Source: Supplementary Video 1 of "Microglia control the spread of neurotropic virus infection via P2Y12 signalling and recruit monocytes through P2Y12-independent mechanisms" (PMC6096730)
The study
The authors ask how microglia, the resident immune cells of the brain, behave towards neurons infected with a neurotropic herpesvirus, pseudorabies virus (PRV). The virus is injected in the periphery and reaches the brain by retrograde spread across synapses, so the brain tissue is not injected directly.

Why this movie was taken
To watch microglia and an infected neuron in the living brain. It is in vivo two-photon imaging through a cranial window over the cerebral cortex of a Cx3Cr1 +/GFP reporter mouse, 7 days after intraperitoneal injection of the strain PRV-Bartha-DupDSRed (BDR). Green: GFP in microglia. Red: DsRed made by the virus with immediate-early timing, marking an infected neuron. Single panel, 392 by 392 pixels, 50 frames; the printed clock runs from 0 to 147 min, so about 3 min per frame. No scale bar is visible in the frames shown, and the imaging depth is not stated.

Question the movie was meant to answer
What do the microglia around an infected neuron do over this period, in cell body position, shape and processes, and does the red signal change?

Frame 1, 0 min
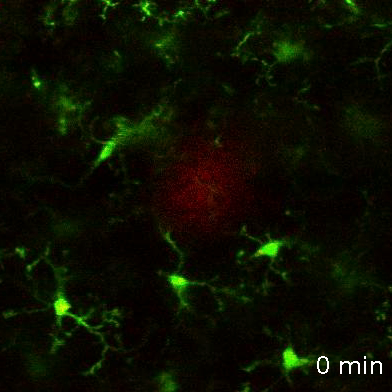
Microglia here share the cortex with a neuron that PRV has reached across synapses. In healthy cortex, each microglial cell body stays nearly still within its own territory while its branched processes extend and retract over minutes, sampling synapses and neuronal cell bodies. ATP or ADP leaking from a stressed cell can draw those processes in through the P2Y12 receptor, and a stronger or longer signal can bring the whole cell. The movie tests which response, if any, an infected neuron provokes without the needle wound of a brain injection.

The neuron is already expressing viral genes, since DsRed fills a broad, hazy area; the blurred edge probably means much of its cell body lies outside the focal plane, so its true outline is uncertain. Most nearby microglia still look like surveying cells, with small cell bodies, branched arbors and space between neighbours, and no GFP-bright cell body sits on the neuron. One microglia sends a long process to the edge of the DsRed area, and faint, thin processes cross it. Another has an elongated body and a broad, blurred extension on the neuron's side. That could be early polarisation, but a single frame cannot separate attraction from chance orientation.

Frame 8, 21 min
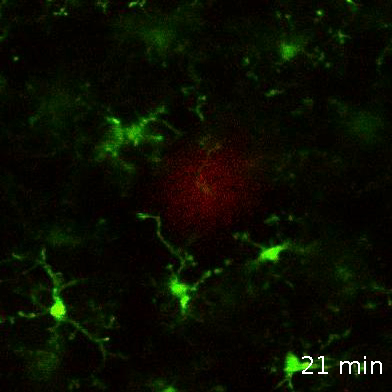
The microglia are surveying with their processes while their cell bodies stay put; the small shifts of the bodies do not amount to migration toward the infected neuron. The cell just below the neuron shows this best. By 12 min its long process has bent at the edge of the DsRed area and turned sideways, and its slightly swollen tip then holds nearly the same place through 21 min. Meanwhile its side branches are remodelled around a stationary body. Such turnover probably reflects actin-driven extension and retraction. A strong purinergic signal would be expected to make many processes converge, and none do so here, although contacts above or below this plane could be missed.

The elongated microglia on the neuron's other side now shows branches in several directions, so my suggestion of early polarisation is weakened; a focal shift probably contributed to its changed shape. Thin processes still cross the DsRed area, whose signal shows no clear lasting change, so the neuron probably remains largely intact.

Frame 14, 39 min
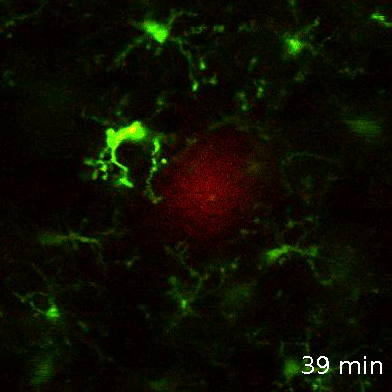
The microglia keep probing the infected neuron with processes, but contact seems to pass from one cell to another while their bodies hold position. The microglia above and to one side of the neuron now has a long, beaded process along its margin. It is faint at 24 min and becomes distinct by 36 min, but its tip advances little, so part of this "growth" is the process coming into focus. By 39 min the tip curls against the DsRed edge.

The cell below loses its sideways tip by 30 min, and its long process then fades. The two processes came almost end to end before this, so mutual avoidance, which keeps microglial territories separate, may have prompted retraction. But that cell's body also dims to less than half its brightness as upper cells brighten, so a focal shift is a strong alternative.

The same shift could explain the upper cell's apparent thickening and the rise in DsRed, whose centre is about 40% brighter at 39 min than at 24 min; continued viral expression could add to it. The yellow patch in the upper cell's body is probably GFP bleed-through, not engulfed DsRed. The neuron shows no sign of breaking up.

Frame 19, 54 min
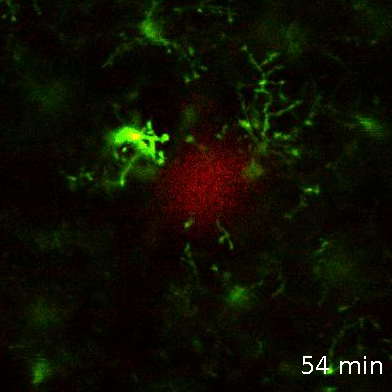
The microglia may now be engaging the infected neuron from several sides at once, although a focal drift accounts for part of this. The best evidence is the bright cell beside the neuron: by 45 min its arms curve around a dark, rounded space and its long margin process sends branches toward the DsRed area, and by 54 min these branches have given way to short, thick arms with bulbous tips on that side. Its body holds position, so this is probably local actin remodelling toward a cue from the neuron, such as ATP, rather than migration.

Process fragments also appear at the neuron's lower edge, and a whole arbor emerges on the far upper side. Its trunk leads to a hazy GFP patch at the neuron's margin, possibly an out-of-focus cell body already faintly there at 39 min. The microglia that lay below the neuron is lost from view by 48 min, while another, below and slightly to the far side, sharpens from a haze already visible at 39 min. They coexist at 42 to 45 min, so they are two cells at different depths, not one that moved. Drift therefore probably reveals much of the far arbor too. My idea of contact passing between cells is weakened. DsRed shows no loss.

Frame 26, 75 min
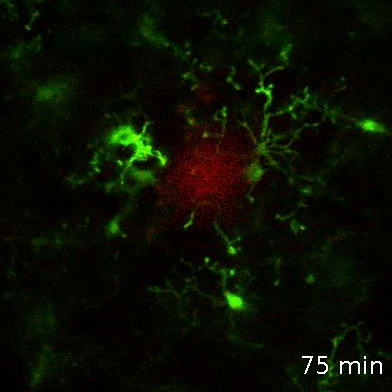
Microglia keep up their contact with the infected neuron without remodelling faster than before, but one thick structure may be mobile. Below the bright cell, a hazy GFP patch at the neuron's margin is joined from 66 min by a broad streak pointing away from the neuron. By 72 min the streak is a thick trunk ending in a bulb, and by 75 min the bulb remains while the link has faded. This could be a cell body moving along a leading process, or a thick protrusion retracting. Its blur leaves the direction of travel unclear, and a *Cx3cr1*-expressing monocyte is also possible.

The bright cell's knobbed arms give way to one stout arm held against the DsRed edge from 66 min, so its local attraction seems sustained. The lower microglia now in view is the second cell, which emerged as the earlier one faded; its sharpening is mostly focal, since its body stays put, and fine processes between it and the neuron suggest contact. The far-side arbor converges beside its hazy patch, supporting a cell body there. DsRed persists, with no sign of engulfment.

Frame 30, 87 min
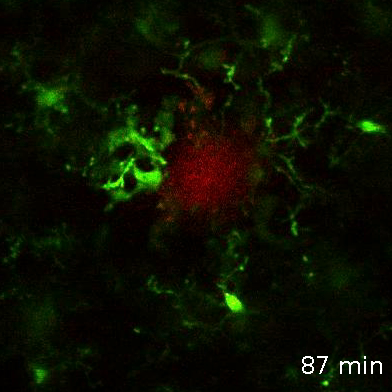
The microglia beside the infected neuron are shifting from thin-process probing to broad, sheet-like protrusion, and by 87 min GFP around the neuron begins to rearrange much more than GFP farther out. The bright cell's compact mass opens into thick GFP arms around dark spaces, and the hazy patch below it becomes a bright, curved lobe pressed to the neuron's margin. The lobe is already bright at 81 min; it dims at 84 min together with DsRed, probably a brief focal change, and is back by 87 min. The arms and lobe now look continuous, but two overlapping cells remain possible. Actin-driven ruffling or cup formation could produce this within minutes; the spaces contain no visible DsRed, so they may surround unlabelled tissue rather than engulfed neuron.

The distant bulb is gone by 78 min, favouring retraction or loss of focus over the cell migration I suggested. A hazy GFP column at the neuron's upper margin may be another arriving process or cell, but the far-side arbor fades as it appears, so focus has shifted too. DsRed puncta above the neuron, intermittently visible since 75 min, are clearer: perhaps a beaded dendrite, or debris. The neuron's main DsRed signal persists, and the lower microglia's body stays put.

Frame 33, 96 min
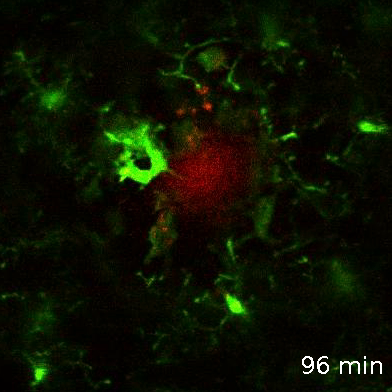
The bright microglia is drawing its spread arms into a compact, amoeboid-like form, still pressed to the infected neuron. Several dark spaces reduce to one, which holds its place as GFP thickens into a ring around it by 96 min. This supports one continuous cell, though overlap remains possible. The ring could be a phagocytic cup, a large vacuole or cytoplasm wrapped around unlabelled tissue; no DsRed is visible inside it. A ruffled patch at the neuron's margin at 93 min gives way to a thin spike crossing the DsRed edge, probably a renewed probe.

Above the neuron, DsRed resolves into separate puncta, and the tip of a branched microglia's process touches the uppermost of them from 90 through 96 min. A small, hazy GFP body with a faint DsRed spot lies just beyond. Below the neuron, from 90 min, puncta lie over another hazy GFP body, perhaps a cell taking up neuronal fragments. Beaded neurites at another depth would look similar, and focus is still shifting. The main DsRed area persists, so any loss is probably in the neuron's outlying parts. The lower microglia's body stays put.

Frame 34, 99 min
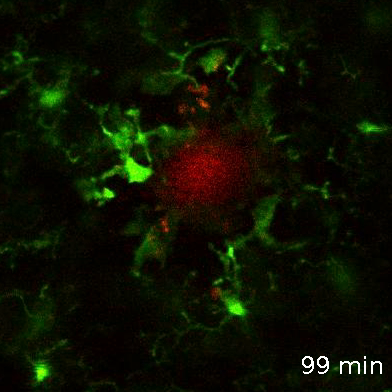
The bright microglia abandons its ring within one 3-min interval and branches again, so the phagocytic cup or large vacuole I suggested at 96 min now looks unlikely. Its GFP gathers into a wedge-shaped mass still facing the infected neuron, while thinner arms open above it and one reaches the neuron's upper margin. A knobbed extension appears on the side away from the neuron. Rapid actin turnover could reshape the cell this way, but part of the change is focal, and the spike across the DsRed edge is no longer visible.

Other microglia are also close to the neuron: the hazy body at its lower far side now shows branches, one approaching the lower microglia's process. Whether these cells migrated in or came into focus remains unclear.

DsRed puncta above the neuron look larger, and another lies beside the lower microglia's body. They could be shed fragments or beaded neurites; uptake is not shown. The main DsRed area persists.

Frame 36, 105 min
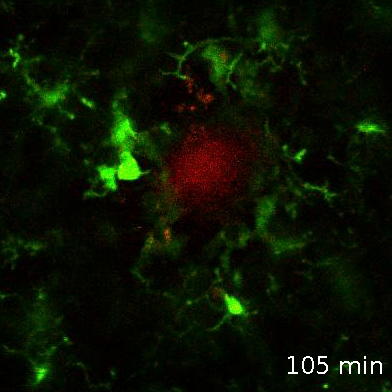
The bright microglia is cycling quickly between spreading and gathering beside the infected neuron, with no clear movement of its main mass. A broad, veil-like GFP lobe facing the neuron's upper margin at 102 min is gone by 105 min, when the cell shows rounded, bright masses joined by a short neck and only a thin spike still pointing at the neuron. Actin-driven protrusion followed by contraction could do this within minutes, but the masses could also be separate cells in contact.

Uptake of neuronal material looks somewhat more plausible above the neuron, where a DsRed spot overlaps the hazy GFP body in all three frames as that body changes shape; overlap in depth remains possible. It looks less certain below, where the large GFP body fades to thin processes while its DsRed punctum remains. The neighbouring arbors dim too, so focus contributes. The main DsRed area persists, and the lower microglia's body stays put.

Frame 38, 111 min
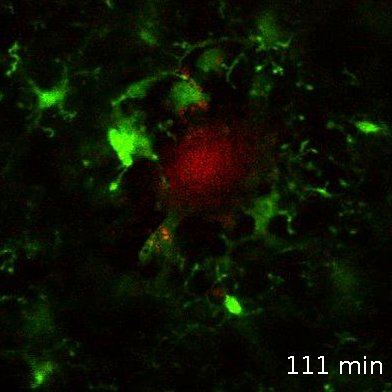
Motile GFP cells now seem to be gathering on DsRed material outside the neuron's main body. Above the neuron, a rounded GFP cell lies beside the puncta at 108 min and another, perhaps the same one, covers part of them by 111 min, while the microglial tip at the uppermost punctum and the hazy GFP body with its DsRed spot both stay put. That steadiness argues against focus alone. If it is one cell, it crossed about two-thirds of the width of the main DsRed area in 3 min, fast for a microglia, so an infiltrating *Cx3cr1*-expressing monocyte or two cells at different depths remain possible. A slender GFP cell or process also arches from the bright microglia to the puncta.

Below, DsRed puncta lie within a GFP body that has dark, vacuole-like spaces, the best hint of phagocytosis so far, though overlap in depth is not excluded.

The bright cell's lower masses merge by 108 min, favouring one cell. Its brightest part then shifts along the neuron's flank, by up to half the DsRed width from 105 to 111 min, toward the puncta above, as if the cell body were starting to move; a tethered knob is left behind, probably a retracting process. The main DsRed area persists.

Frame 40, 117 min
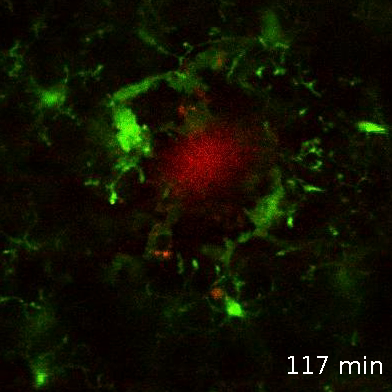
Microglia are handling DsRed material differently above and below the infected neuron, and uptake looks more likely below. There the GFP body sends out a broad arm by 114 min, then forms a ring around a dark space by 117 min. Its DsRed puncta shift away from the neuron and end up on the ring's far rim, so they seem to travel with the cell, as internalised or firmly attached debris would. A focal change could still bring different puncta into view.

Above, the rounded GFP cell leaves the puncta exposed by 114 min, so it had not simply engulfed them all. A ruffled sheet then fills the gap toward the bright microglia, and by 117 min it gives way to a thick, smooth band reaching the puncta. The rapid cell crossing I suggested could therefore have been broad protrusions changing shape.

The bright cell regrows knobbed branches below, and the far-side cell lengthens along the neuron's margin. The main DsRed area persists.

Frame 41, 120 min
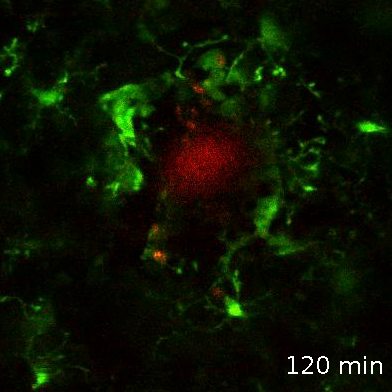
The bright microglia is redistributing its cytoplasm along the infected neuron's flank rather than leaving it. The thick band that reached the puncta at 117 min is largely gone by 120 min, leaving a broad, blunt arm. The compact mass thins, while a veil with a bright rim facing the neuron replaces the knobbed branches below. Retraction at one end and actin-driven spreading at the other could do this within 3 min, though two cells remain possible.

Above the neuron, the small GFP body that has held a DsRed spot in almost the same place since about 96 min brightens, and further lobes extend from it toward the neuron and its far side, leaving other puncta bare. Because it was already there while the band was attached to the bright cell, it is probably a separate cell keeping hold of DsRed material, rather than a detached piece of the band; some lobes may belong to a neighbour. Sharper nearby processes show that focus also contributes.

Below, the GFP ring has collapsed, so its space was probably not a stable vacuole. A brighter DsRed punctum stays with the remaining GFP and another lies nearer the neuron, keeping uptake plausible but unproven. The main DsRed area persists.

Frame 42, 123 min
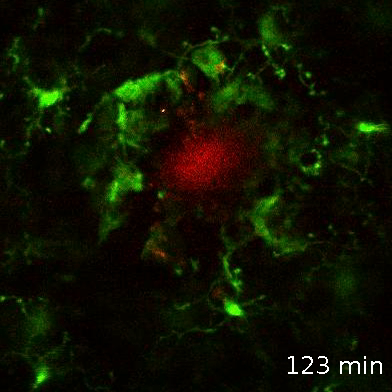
The bright microglia has extended again toward the DsRed puncta above the infected neuron, so the withdrawal at 120 min was one phase of repeated protrusion. Its blunt arm becomes a long, thick one whose hooked tip meets an elongated DsRed streak, while its compact mass thins to a strand. Cytoplasm probably flowed into the arm behind actin-driven growth. The lower veil gathers into an angular mass with a tail away from the neuron, still leaving one or two cells possible.

Above, the lobed GFP mass resolves into a rounded body and a separate hazy sheet. The rounded body keeps a DsRed punctum at its rim, and the clear gap from the arm favours a separate cell. Attachment or early uptake fits, but overlap in depth remains possible.

Below, the DsRed punctum is dimmer and elongated within a broader GFP body; deformation, breakdown or defocus could explain this. The far-side cell flattens into a bent, sheet-like form. The main DsRed area persists, and the lower microglia's body stays put.

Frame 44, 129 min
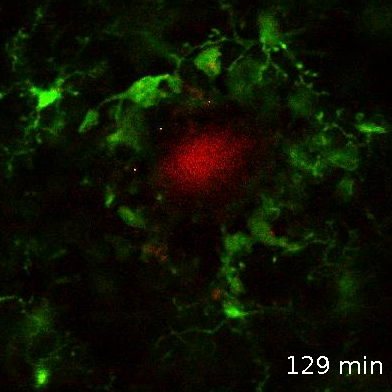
The bright microglia is concentrating its cytoplasm near the DsRed material above the infected neuron. At 126 min veils and lobes still line the neuron's flank, but by 129 min the long arm has shortened into a thick body with a dark space at its puncta-facing end and a thin, bulb-tipped process trailing behind. Actomyosin contraction probably gathers it. Only small pieces remain of the lower mass, which may be a second cell leaving focus or retracted parts of the first.

The separate rounded cell above still carries DsRed, at its rim at 126 min and apparently within its outline by 129 min. Uptake becomes more plausible, though overlap in depth remains. The nearby streak fades, through clearance or defocus.

Below, GFP nearly disappears while DsRed granules stay, weakening my suggestion that they travel inside that cell. Thickened GFP processes nearly bridge the far-side cell and the lower microglia, whose body stays put. The main DsRed area persists.

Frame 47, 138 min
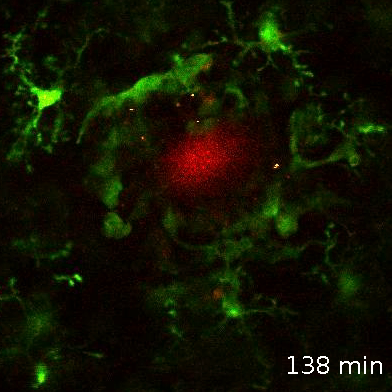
GFP-positive cells still border roughly three-quarters of the infected neuron's circumference as a broken ring, while microglia farther out keep branched arbors and fixed cell bodies, which suggests a local cue from the neuron. The ring is no more complete than at 120 to 123 min, but its members keep changing shape. The bright microglia draws into a smooth spindle with a trailing tail at 132 min, its tip reaching a DsRed spot. It dims and branches at 135 min, then by 138 min forms a long band alongside the neuron. That band now looks continuous with the DsRed-carrying cell above; because that cell has held its place and its DsRed spot since about 96 min, contact between two cells is the likelier reading, though fusion of their outlines in depth looks the same. Attachment or uptake of the DsRed remains plausible.

Lobes line the near flank, ending in a rounded body. On the far side, hazy GFP resolves into a loop around a dark space, perhaps a transient cup like earlier ones. A band below the neuron at 135 min breaks into a knob and thin arcs by 138 min. Focus still contributes, but the main DsRed area persists, so the neuron is being surrounded without visible engulfment of its body.

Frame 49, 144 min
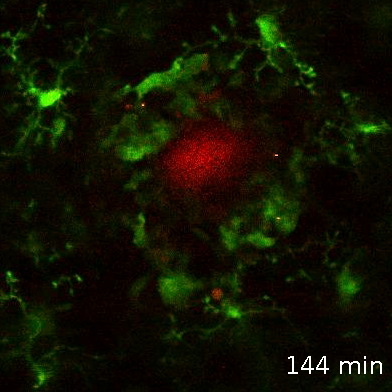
GFP-positive cells are tightening around the infected neuron through short-lived contacts, with no sign yet of engulfing its body. At 141 min the long band sends a thick, bulb-tipped arm down to the neuron's DsRed edge. By 144 min the arm is reduced to hazy patches and the band has lost its tail, while a broad, lobed mass presses on the near flank. Actin-driven protrusion and contraction could shift cytoplasm this way, but the mass may be a second cell. DsRed remains at the band's far end, favouring firm attachment or uptake over chance overlap.

The far-side loop opens into a hook, then fragments, so it was not a stable phagocytic compartment. Lobes thicken on the neuron's lower far side, and a rounded GFP body appears beside the lower microglia, by arrival or focal shift. That microglia's body stays put; its fine processes lie near a now sharply round DsRed punctum, probably debris. The neuron's main DsRed signal shows no lasting loss.

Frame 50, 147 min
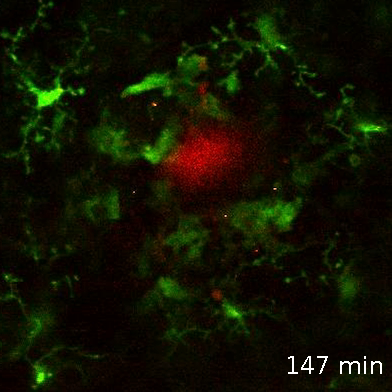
GFP-positive cells end the movie still remodelling around an infected neuron that remains DsRed-positive. The long band has separated: a smooth spindle lies apart from a hazy GFP patch that keeps the DsRed spot at its edge. This again favours two cells touching, though a neck could have left focus, and firm attachment or uptake remains plausible. On the near flank, the broad mass draws into a bent arm pressed to the neuron. A faint tongue of mixed signal at its tip could be contact or overlap in depth. The lower far-side lobes merge into a broad band, while hazy GFP appears below the neuron, by arrival or focal shift.

Across 147 min, sparse process contact gave way to crowding by motile, amoeboid-looking cells, while outlying microglia stayed branched and the lower one nearly kept its place from the time it came into view at about 48 min. The neuron's DsRed ends about 2.4 times as bright at its centre as at the start, within an area about 40% smaller, through focus or continued expression. A local cue, perhaps ATP or ADP sensed through P2Y12, would fit but is untested here. The neuron's body is surrounded, not visibly engulfed.

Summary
Branched microglia normally survey brain tissue with moving processes while their cell bodies stay put, and signals from a stressed neuron can draw in processes or whole cells. At 0 to 39 min, sparse processes touched or crossed the area of a DsRed-positive infected neuron. From 45 to 75 min, the bright cell beside it formed short, knobbed arms and then a stout arm toward it; meanwhile the plane drifted, and the microglia first seen below the neuron was replaced in view by a different one from about 48 min. From 87 min, GFP around the neuron rearranged strongly from frame to frame while the outlying field changed no faster than before. Cells on the near flank cycled between sheets, compact masses, rings and arms, usually within 3 to 6 min, probably through actin protrusion and contraction. DsRed puncta became distinct by 90 to 105 min, and GFP-positive cells overlapped or touched several. From 105 to 132 min the bulk of GFP on that flank shifted by about one neuron width toward the puncta above. By 120 min, amoeboid-looking cells formed a broken ring, which persisted to the end while outlying microglia kept branched arbors.

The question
Partly answered. GFP-positive cells accumulated around the infected neuron and changed from thin probing to broad contact: they bordered about a third of its circumference at 0 min, just over half at 75 min and three-quarters or more at 120 to 138 min. Drift explains part of the early rise, but from 75 min the lower and distant far-side cell bodies remain recognisable, so a focal shift is unlikely to explain all the later crowding. Displacement of cell bodies is likely, as the authors' legend also states, but no single cell can be followed from a distance to the neuron. The main DsRed signal is not lost: its centre becomes about 2.4 times brighter and its area about 40% smaller by 147 min, through focus or continued expression. Engulfment of the neuron's body is not seen. Infection is not proven as the cause, because there is no in vivo uninfected or laser-exposure control, and laser damage alone can draw microglial processes into a ring (PMC6513965). Tiny one-frame specks bright in both channels recur from 123 min, after the crowding began; they may be autofluorescent debris or photodamage. P2Y12 signalling is a reasonable candidate, since its loss reportedly more than halved microglial recruitment to infected neurons (PMC6454758), but this movie does not test it.

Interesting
First, amoeboid-looking cells crowd the neuron while branched cells remain nearby. They could be transformed microglia or infiltrating *Cx3cr1*-expressing monocytes; I am confident of the two shapes but not of identity. *Ccr2* reporters, inducible microglial lineage labelling and P2Y12 or Tmem119 staining, allowing for loss of these markers on activation, would help.

Second, DsRed puncta appear outside a persisting cell body, and fewer are visible above it by 147 min. One spot above stays with a rounded GFP body from about 96 to 147 min, the best case for attachment or uptake, whereas spots below stay behind as GFP there fades. Neurites might bead or fragment early and be cleared before the body; confidence is low to moderate, since focus changes. Dense z-stacks, dendritic labelling and CD68 staining or correlated electron microscopy would test this.

Third, GFP rings form around dark spaces, including a small one on the far side at 123 min, and some collapse within minutes. They might be failed phagocytic cups, macropinocytosis or wrapped unlabelled structures; the rings are clear, their function is not. Fast volumetric imaging with actin and phosphoinositide reporters, plus an extracellular dye, could distinguish these.

